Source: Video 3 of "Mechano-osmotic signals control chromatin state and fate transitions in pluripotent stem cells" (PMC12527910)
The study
The authors use human pluripotent stem cells, embryo models and human embryos to ask how nuclear shape, volume and mechanics relate to growth factor signalling, chromatin and cell fate changes.

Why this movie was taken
It is part of the work on what surrounds the nucleus and might affect its shape. Live colony of human induced pluripotent stem cells with tagged LaminB1-RFP (yellow, nuclear envelope), stained with FastAct (cyan, actin cytoskeleton) and MemGlow (red, plasma membrane). The matching figure says the cells are in basal medium, lacking the growth factors FGF2 and TGF-β1 that maintain pluripotency; the video caption does not state the medium. Left: merged overview with a boxed region (ROI). Right: the ROI enlarged as MemGlow, LaminB1-RFP and FastAct in grey, and their merge. Spinning-disc confocal, 63× oil objective, 2 min per frame, 15 frames; the printed clock runs from 00:00 to 00:28, which fits hours:minutes, so 28 min. Scale bar 10 µm (overview).

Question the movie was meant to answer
How do the actin cytoskeleton and plasma membrane around a nucleus relate to the shape of its envelope over time, if at all?

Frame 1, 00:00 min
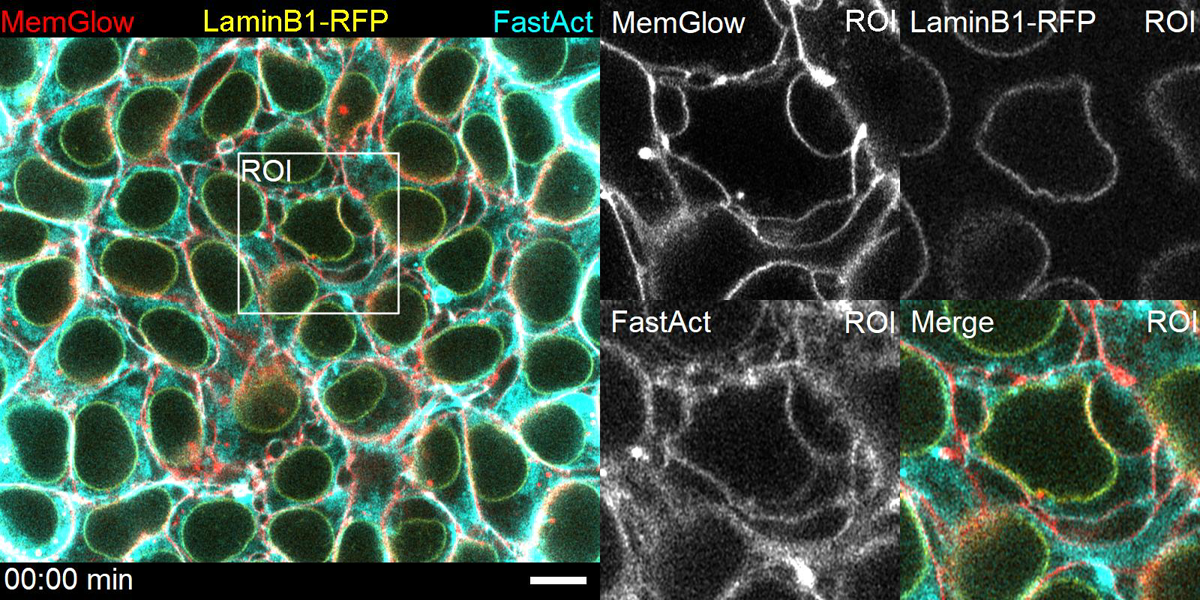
These human pluripotent stem cells form a tightly packed epithelial colony in which each nucleus fills most of its cell, leaving a thin rim of cytoplasm between nuclear envelope and cell cortex. LaminB1-RFP marks the lamina beneath the inner nuclear membrane, FastAct the actin network and MemGlow the plasma membrane. In general, nuclear shape reflects a balance: osmotic pressure and chromatin push outward, the lamina resists, and the cytoskeleton and neighbours push or pull from outside. Pluripotent cells typically have little lamin A/C, so their nuclei should deform easily. The movie asks whether the envelope follows the surrounding actin and membrane; if the medium is indeed basal, the cells have also lost FGF2 and TGF-β1 support.

Most nuclei are now smooth ovals, many lying close to actin-rich cell borders. The boxed nucleus instead has a deep concavity ending in a sharp corner. Into it fits a rounded compartment, bounded by MemGlow and FastAct and lacking its own lamin rim in this plane. It is probably a bleb or protrusion from a neighbour, or a membrane-lined vacuole. The matching curves suggest that it indents the nucleus, but one frame cannot exclude a membrane settling into an existing dent.

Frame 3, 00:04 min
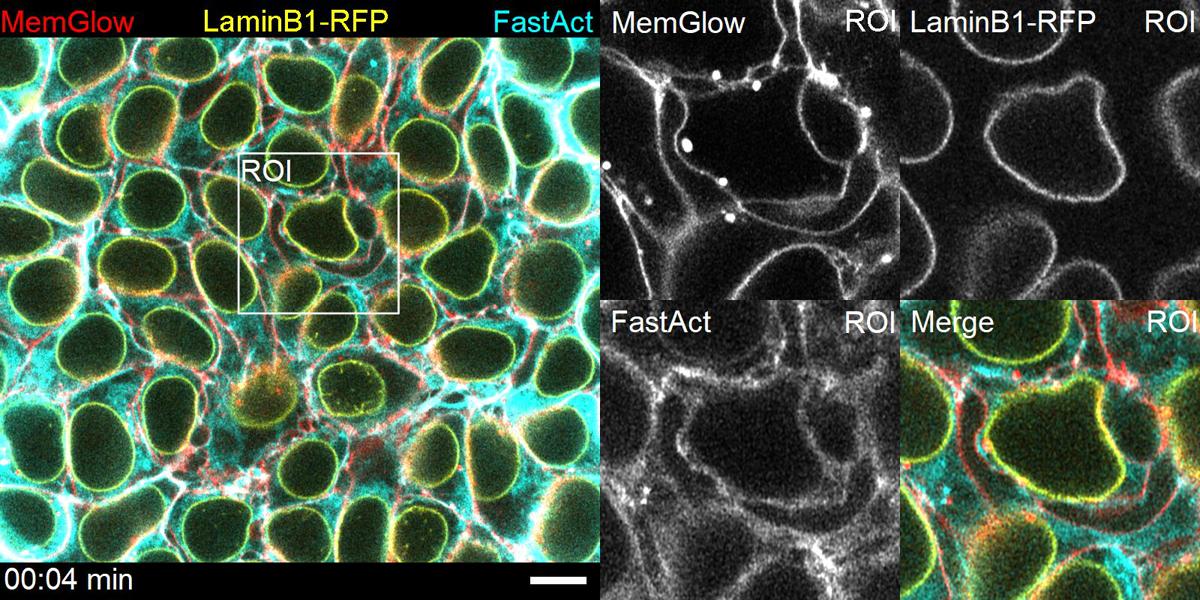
The boxed nucleus keeps its main concavity, about 1 µm deep, while the finer contours of its lamina change within minutes. The MemGlow- and FastAct-bounded compartment still sits in the hollow, with its membrane too close to LaminB1 to separate. The sharp corner above has become a blunt lobe, bounded by a second, shallower hollow in the upper envelope. A persistent dent beside a persistent neighbour fits sustained local confinement. A lower notch at 2 min, about 0.7 µm deep, had no MemGlow border pressed into it and is gone by 4 min, so brief wrinkles may arise without membrane contact in a slack, compliant lamina. This is still only co-localisation, since compartment and dent have not yet changed together. On the opposite side, a small membrane-bound compartment has lost its closed outline, leaving a bowed border beside a convex lamina.

Elsewhere, a nucleus below a meeting point of actin-rich borders shows a lamin fold at 2 min that is gone by 4 min. In a large cell nearby, LaminB1 becomes patchy with internal spots, possibly folds or early mitotic remodelling. Lamin outlines sharpen across the field, so a small focus shift may contribute to these changes.

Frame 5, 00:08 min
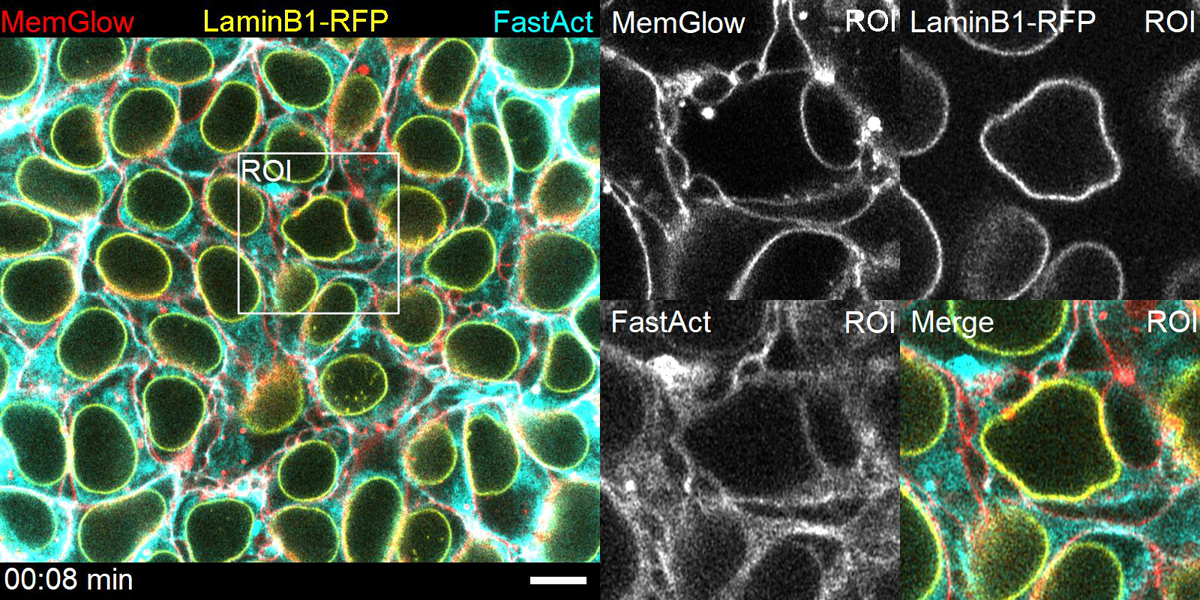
The boxed nucleus abruptly relaxes its main dent, and the compartment beside it changes shape in step. At 6 min the LaminB1 concavity is still nearly as deep as before, although the lobe above it has broadened; by 8 min its depth has halved to about 0.45 µm, and the compartment is a taller oval with a flatter facing side. This is the first paired change, and it strengthens the idea that membrane and cortex locally shape a compliant envelope. It does not show which moves first: the compartment could be yielding to a nucleus that pushes back.

The small MemGlow-bounded compartments along the upper border were there from the start, yet the hollow in the lamina below them shrinks; only a flatter stretch nearer the opposite corner remains. Nearby membrane therefore does not always leave a mark. The neighbouring nucleus beyond the large compartment becomes scalloped beside a cluster of small membrane structures.

FastAct is no brighter on the compartment's facing side than on the rest of its rim, and a bright FastAct patch appears at a membrane junction away from the lamina, so actin's role at the dents remains open.

The spotted nucleus now has a smooth, continuous rim, which weakens the early mitosis suggestion.

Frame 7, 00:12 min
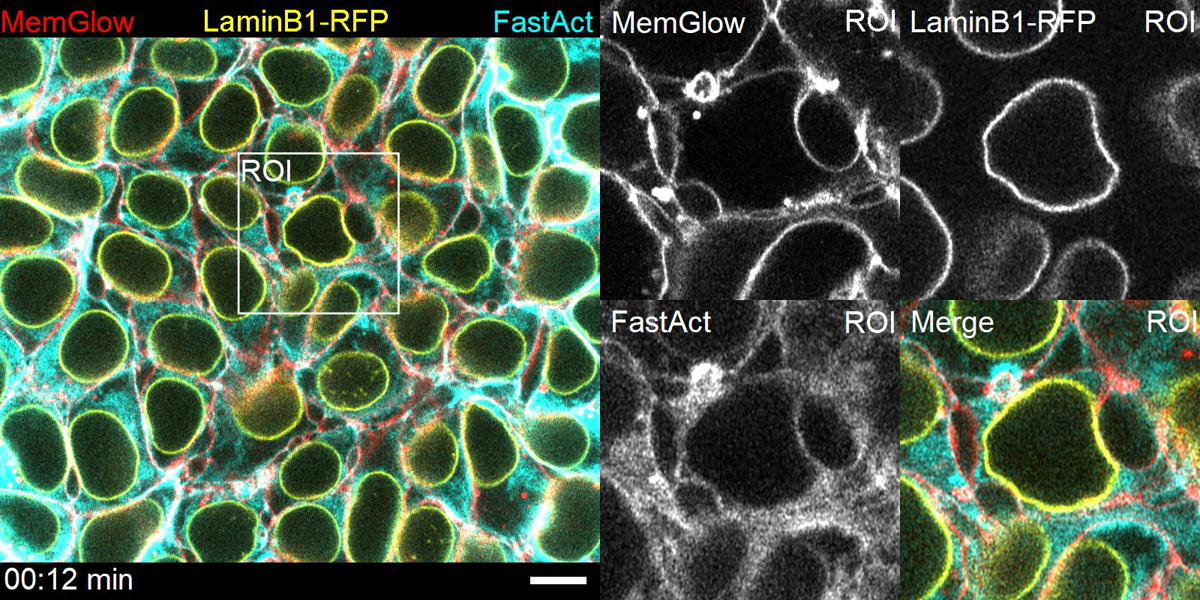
The boxed nucleus rounds up on most sides, but its main dent deepens again beside the large neighbouring compartment. By 10 min the pointed corner opposite that compartment has blunted and the upper border is losing its flat stretch; by 12 min it bulges outward. This fits local release of a compliant lamina, although the order of events within 2 min is unresolved.

The large compartment becomes a rounder oval, and the LaminB1 hollow following it goes from about 0.45 to 0.7 µm deep. The flattening at 8 min was therefore reversible. FastAct outlines the compartment, including its side facing the nucleus, so cortical actin could stiffen or transmit this contact, but that edge is no brighter than the rest of the rim.

At the upper border, a FastAct-rich patch beside a small membrane compartment at 10 min gives way to a compact ring rich in MemGlow and FastAct at 12 min. Actin gathering before the ring closes up would suit a macropinosome forming from a ruffle, though a collapsed protrusion is also possible. The lamina just below it is convex.

The scalloped neighbour now shows a blurred, smoother edge; it has probably shifted relative to the focal plane, so its recovery cannot be judged.

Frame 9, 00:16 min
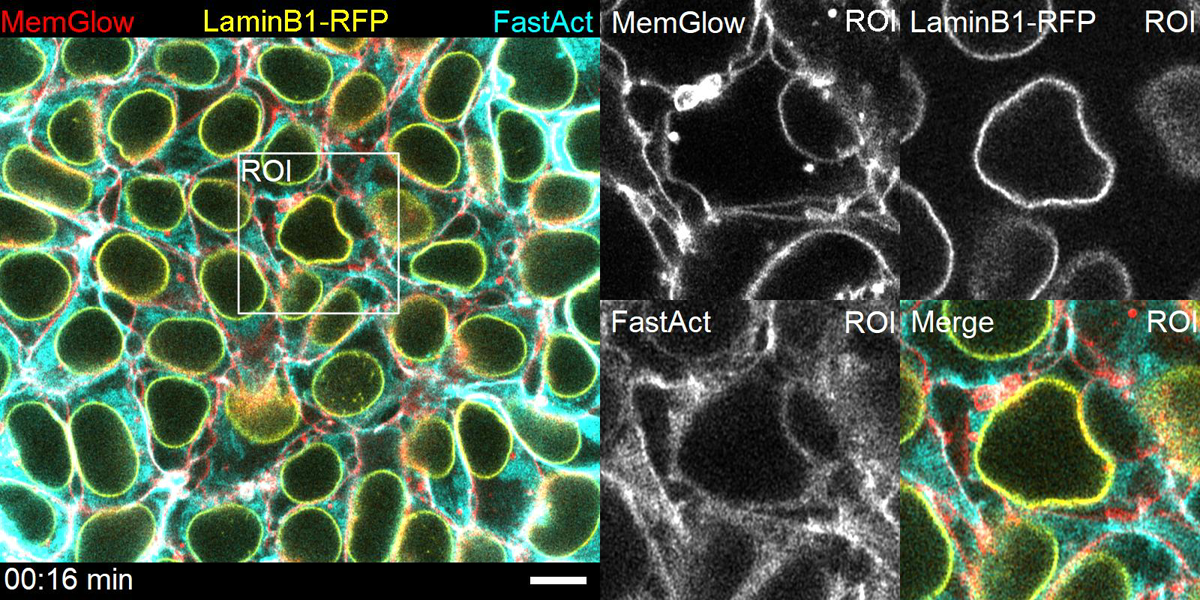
The boxed nucleus is dented afresh: its main LaminB1 hollow returns to about 1 µm at 14 min, as deep as at the start, and its rounded outline becomes almost triangular by 16 min. The large compartment broadens over the same minutes, with its membrane still lying on the lamina, so dent and compartment again change together, now in the opposite direction from 8 min. On the opposite side, the small membrane pocket at the lower edge shrinks by 14 min and loses its closed outline by 16 min, leaving a border that bows toward the nucleus, while the nearby lamina straightens into an oblique edge. The upper border also flattens beside the membrane ring. Shape therefore seems to depend on several local contacts, although 2 min sampling cannot tell which side drives the change.

The ring begins to separate the two markers: its FastAct drops by about a quarter at 14 min and is a weaker, one-sided patch at 16 min, while MemGlow stays strong as the ring elongates. Macropinosomes in other cells shed an actin coat (PMC8590015), so this is possible here, but drift out of focus could contribute. Membrane beside the lamina thus need not carry dense actin.

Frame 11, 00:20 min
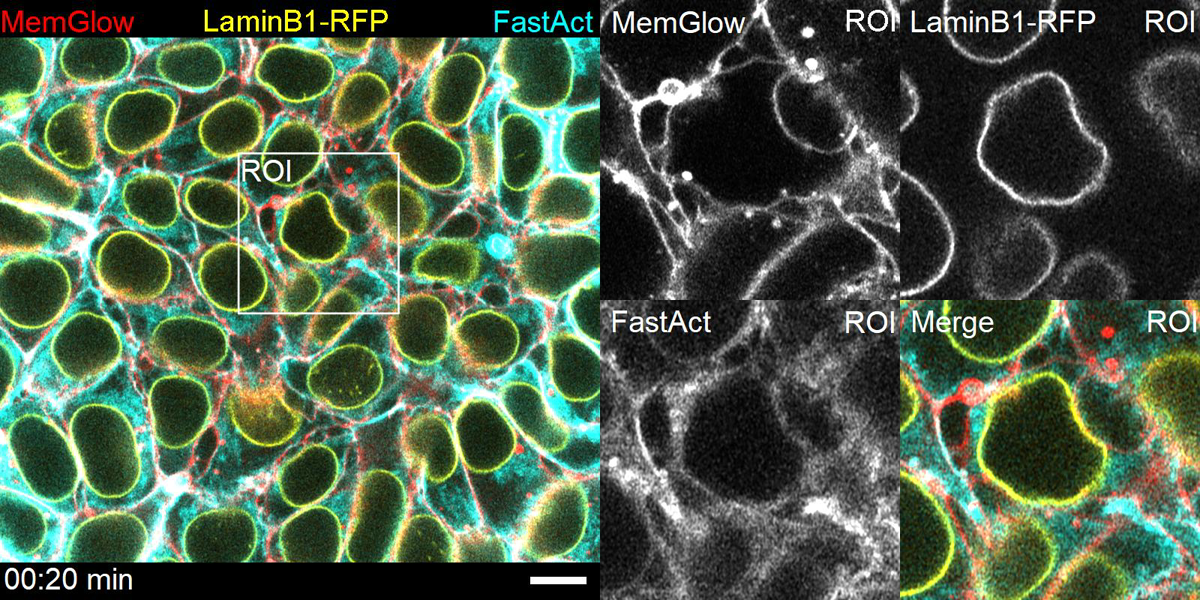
The boxed nucleus is rounding again on its lower side while keeping its main dent, so its contacts seem to shape it locally rather than as a whole. At 18 min the LaminB1 outline is still nearly triangular; by 20 min its straight oblique lower edge has become a curve. Over the same interval, the membrane border that bowed toward that edge straightens and its junctions rearrange, which fits local release. A nucleus pushing outward from within could look the same.

The large compartment stays in the hollow, slightly smaller and rounder, and the concavity is narrower, with a small kink. MemGlow still outlines the compartment clearly, but its FastAct rim facing the nucleus has become ragged. The dent therefore does not seem to need a sharply defined actin rim, although blurring of neighbouring nuclei suggests a focus change that could hide one. The upper membrane ring becomes compact again without regaining FastAct, which weakens the idea that its earlier actin loss was only defocus.

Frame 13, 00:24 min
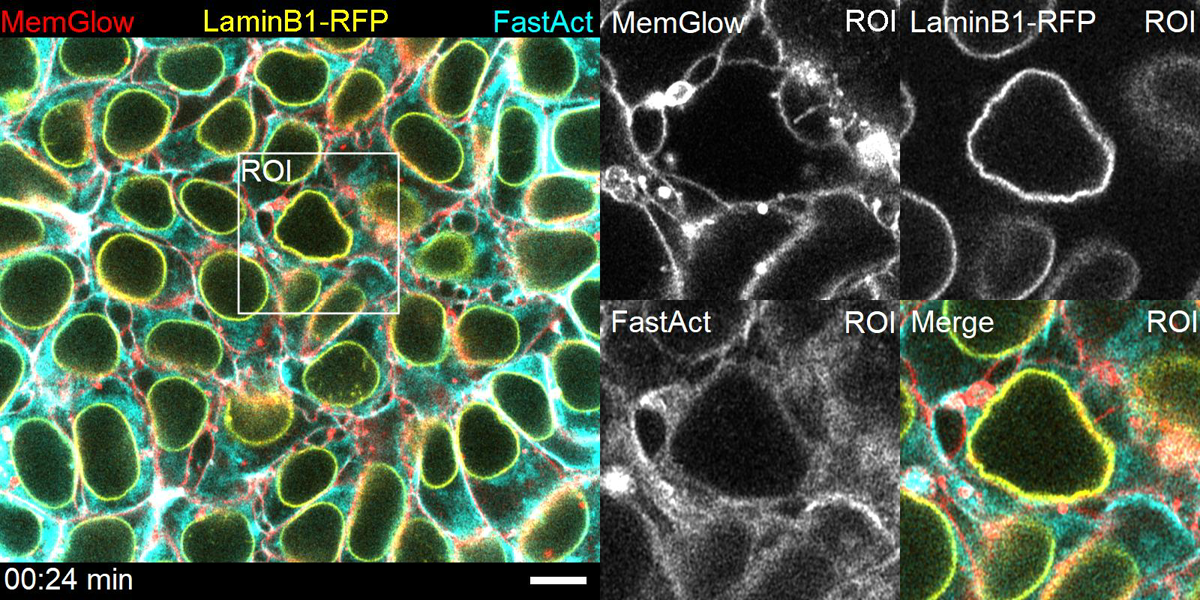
The boxed nucleus loses most of its long-standing dent as the compartment in it remodels. The LaminB1 concavity is shallower by 22 min, about 0.7 µm, and by 24 min it is an almost straight, slightly wavy edge, about 0.3 µm deep. MemGlow shows the compartment shrinking, with internal membranes and vesicles crowding around it, probably as it collapses or fuses with its neighbours. This is the clearest pairing so far and fits local release, although a nucleus pushing it aside remains possible.

The nucleus does not become round: it is triangular again, with a flattened lower edge lying along a MemGlow border. Its outline in this plane is about 10% larger than at 20 min, partly because the dent has filled. Its lamina is nevertheless finely crinkled, which fits slack envelope and argues against swelling that stretches it smooth; a changed section through the nucleus could also enlarge the outline.

FastAct no longer gives the shrinking compartment a distinct rim, and its once dark interior fills with FastAct signal, so its actin and membrane changes cannot be separated. On the opposite side, a widening compartment with a strong FastAct rim lies beside the nucleus with no matching deep dent, so a nearby actin-rich surface alone does not indent it.

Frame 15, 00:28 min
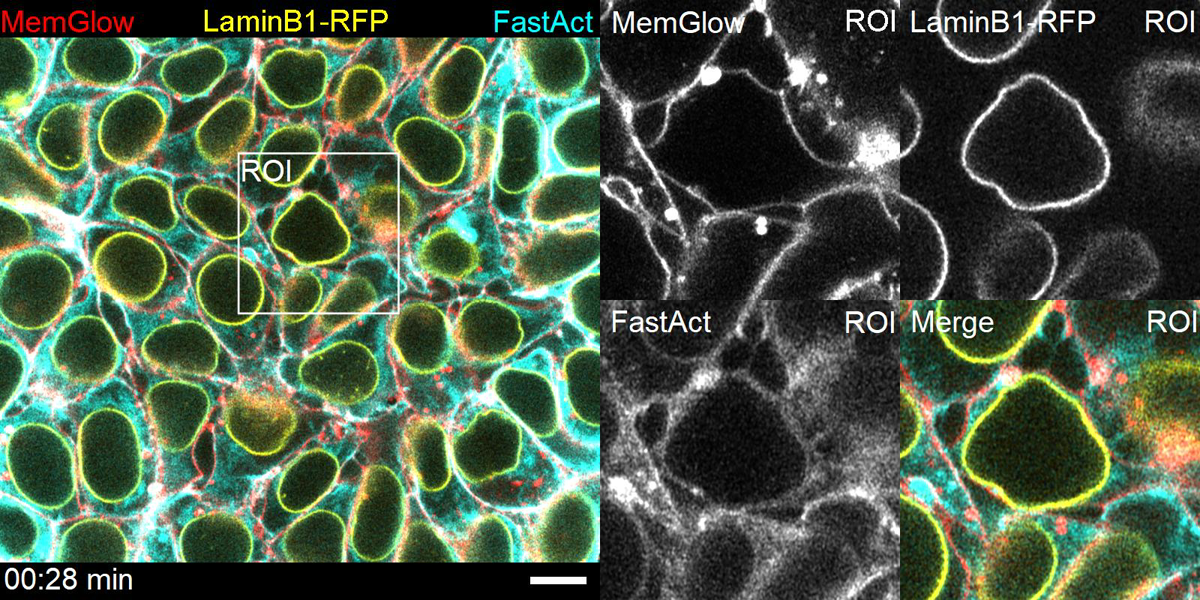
The boxed nucleus does not settle into an oval once its main dent has gone; it takes on broader lobes. The former indenting compartment narrows at 26 min and loses its closed outline by 28 min, leaving one MemGlow border that bows toward the nucleus. The facing LaminB1 edge keeps only a shallow hollow, about 0.2 µm deep, which supports local release.

The fine crinkles fade while nuclear area in this plane rises only about 4% from 24 min, though it is now about 15% above 20 min. The envelope is probably a little tauter, from slight swelling or simply a changed focal section. A hollow nearly 0.5 µm deep forms in the lower edge on the opposite side, near converging membrane borders.

FastAct outlines enlarging compartments above the nucleus, yet the lamina there stays convex, so actin-lined neighbours do not always indent it. The compact membrane structure at the upper border is FastAct-rich again by 28 min, so its earlier actin loss was not final, and it too leaves the lamina convex. Elsewhere, a nucleus gains a sharp kink, so remodelling is not unique to this cell.

Over 28 min, envelope shape tracks nearby membrane more consistently than actin brightness, but this association cannot establish force or causality.

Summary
In this packed stem cell colony, each nucleus fills most of its cell, so membrane and cortex lie close to a lamina that reshapes within minutes. At 00:00 the boxed nucleus has a LaminB1 concavity about 1 µm deep, fitted around a MemGlow- and FastAct-bounded compartment. The dent halves in depth abruptly between 00:06 and 00:08 as the compartment's facing side flattens. The nucleus then rounds on its other sides by 00:12, but the dent deepens again, back to about 1 µm between 00:14 and 00:18, as the compartment broadens. It becomes shallower from 00:20 and almost straight by 00:24 as the compartment shrinks. By 00:28 the compartment has lost its closed outline and a shallow hollow remains, while another forms in the lower edge. Elsewhere the outline becomes nearly triangular by 00:16, has a curved lower edge by 00:20 and is triangular again by 00:24, as nearby membrane borders rearrange. The nucleus never settles into an oval. Many other nuclei stay smooth, though some fold, scallop or kink. Its shape probably reflects changing local contacts balanced against pressure from within.

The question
The movie answers it partly. The envelope follows adjacent membrane locally: the compartment's membrane lies on the lamina, and dent and compartment flatten together by 00:08, grow together by 00:14 to 00:18 and decline together from 00:20. Membrane is not the whole story, because a lower notch at 00:02 has no membrane pressed into it, and small compartments along the upper border coexist with a disappearing hollow. Actin is a weaker correlate. FastAct lines the compartment early on, but its facing edge is no brighter than the rest of the rim and its brightness does not track dent depth; the lamina also stays convex beside actin-lined compartments at 00:28. This does not exclude actin-generated force, which brightness cannot report. Cause is unresolved: a compartment may press on the nucleus, or a nucleus may displace it. The boxed nucleus also enlarges by about 15% in this plane from 00:20 to 00:28, which could be swelling or a changed section. One closely followed nucleus, one plane, 2 min sampling, focus drift and no perturbation limit the conclusion.

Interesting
1. The indenting compartment has a FastAct-poor interior, nearly as dark as a nucleus at its darkest and unlike the surrounding cytoplasm, until it fills with signal as it collapses from 00:24. It could be a fluid-filled vacuole or intercellular space rather than a neighbour's cytoplasm, although a bleb could also look dark. Confidence is moderate. Extracellular fluorescent dextran, mosaic cytosolic labels and z-stacks would distinguish these; altering osmolarity would test whether its pressure dents the nucleus.

2. A compact membrane ring above the boxed nucleus follows a FastAct patch, is FastAct-rich at 00:12, and loses about a third of that signal by 00:18 to 00:20 while MemGlow stays strong. It may be a macropinosome shedding its actin coat, as described in other cells (PMC8590015). A membrane structure at the same border is FastAct-rich again at 00:28, which suggests either renewed actin assembly or a second structure. Confidence is low. Dextran uptake, Rab5 imaging and inhibition of macropinocytosis could test this, including with and without FGF2 and TGF-β1.

3. A large nucleus near the boxed one keeps internal LaminB1 spots from about 00:04 to 00:28 with a continuous rim, while its outline in this plane grows from about 75 to 115 µm². The spots could be invaginations or lamin foci; lasting 24 min without rim breakdown makes late prophase unlikely. Growth could reflect an early G1 nucleus, or a section moving toward its widest level. Confidence is low. Z-stacks with DNA, nuclear membrane and cell-cycle markers would help.

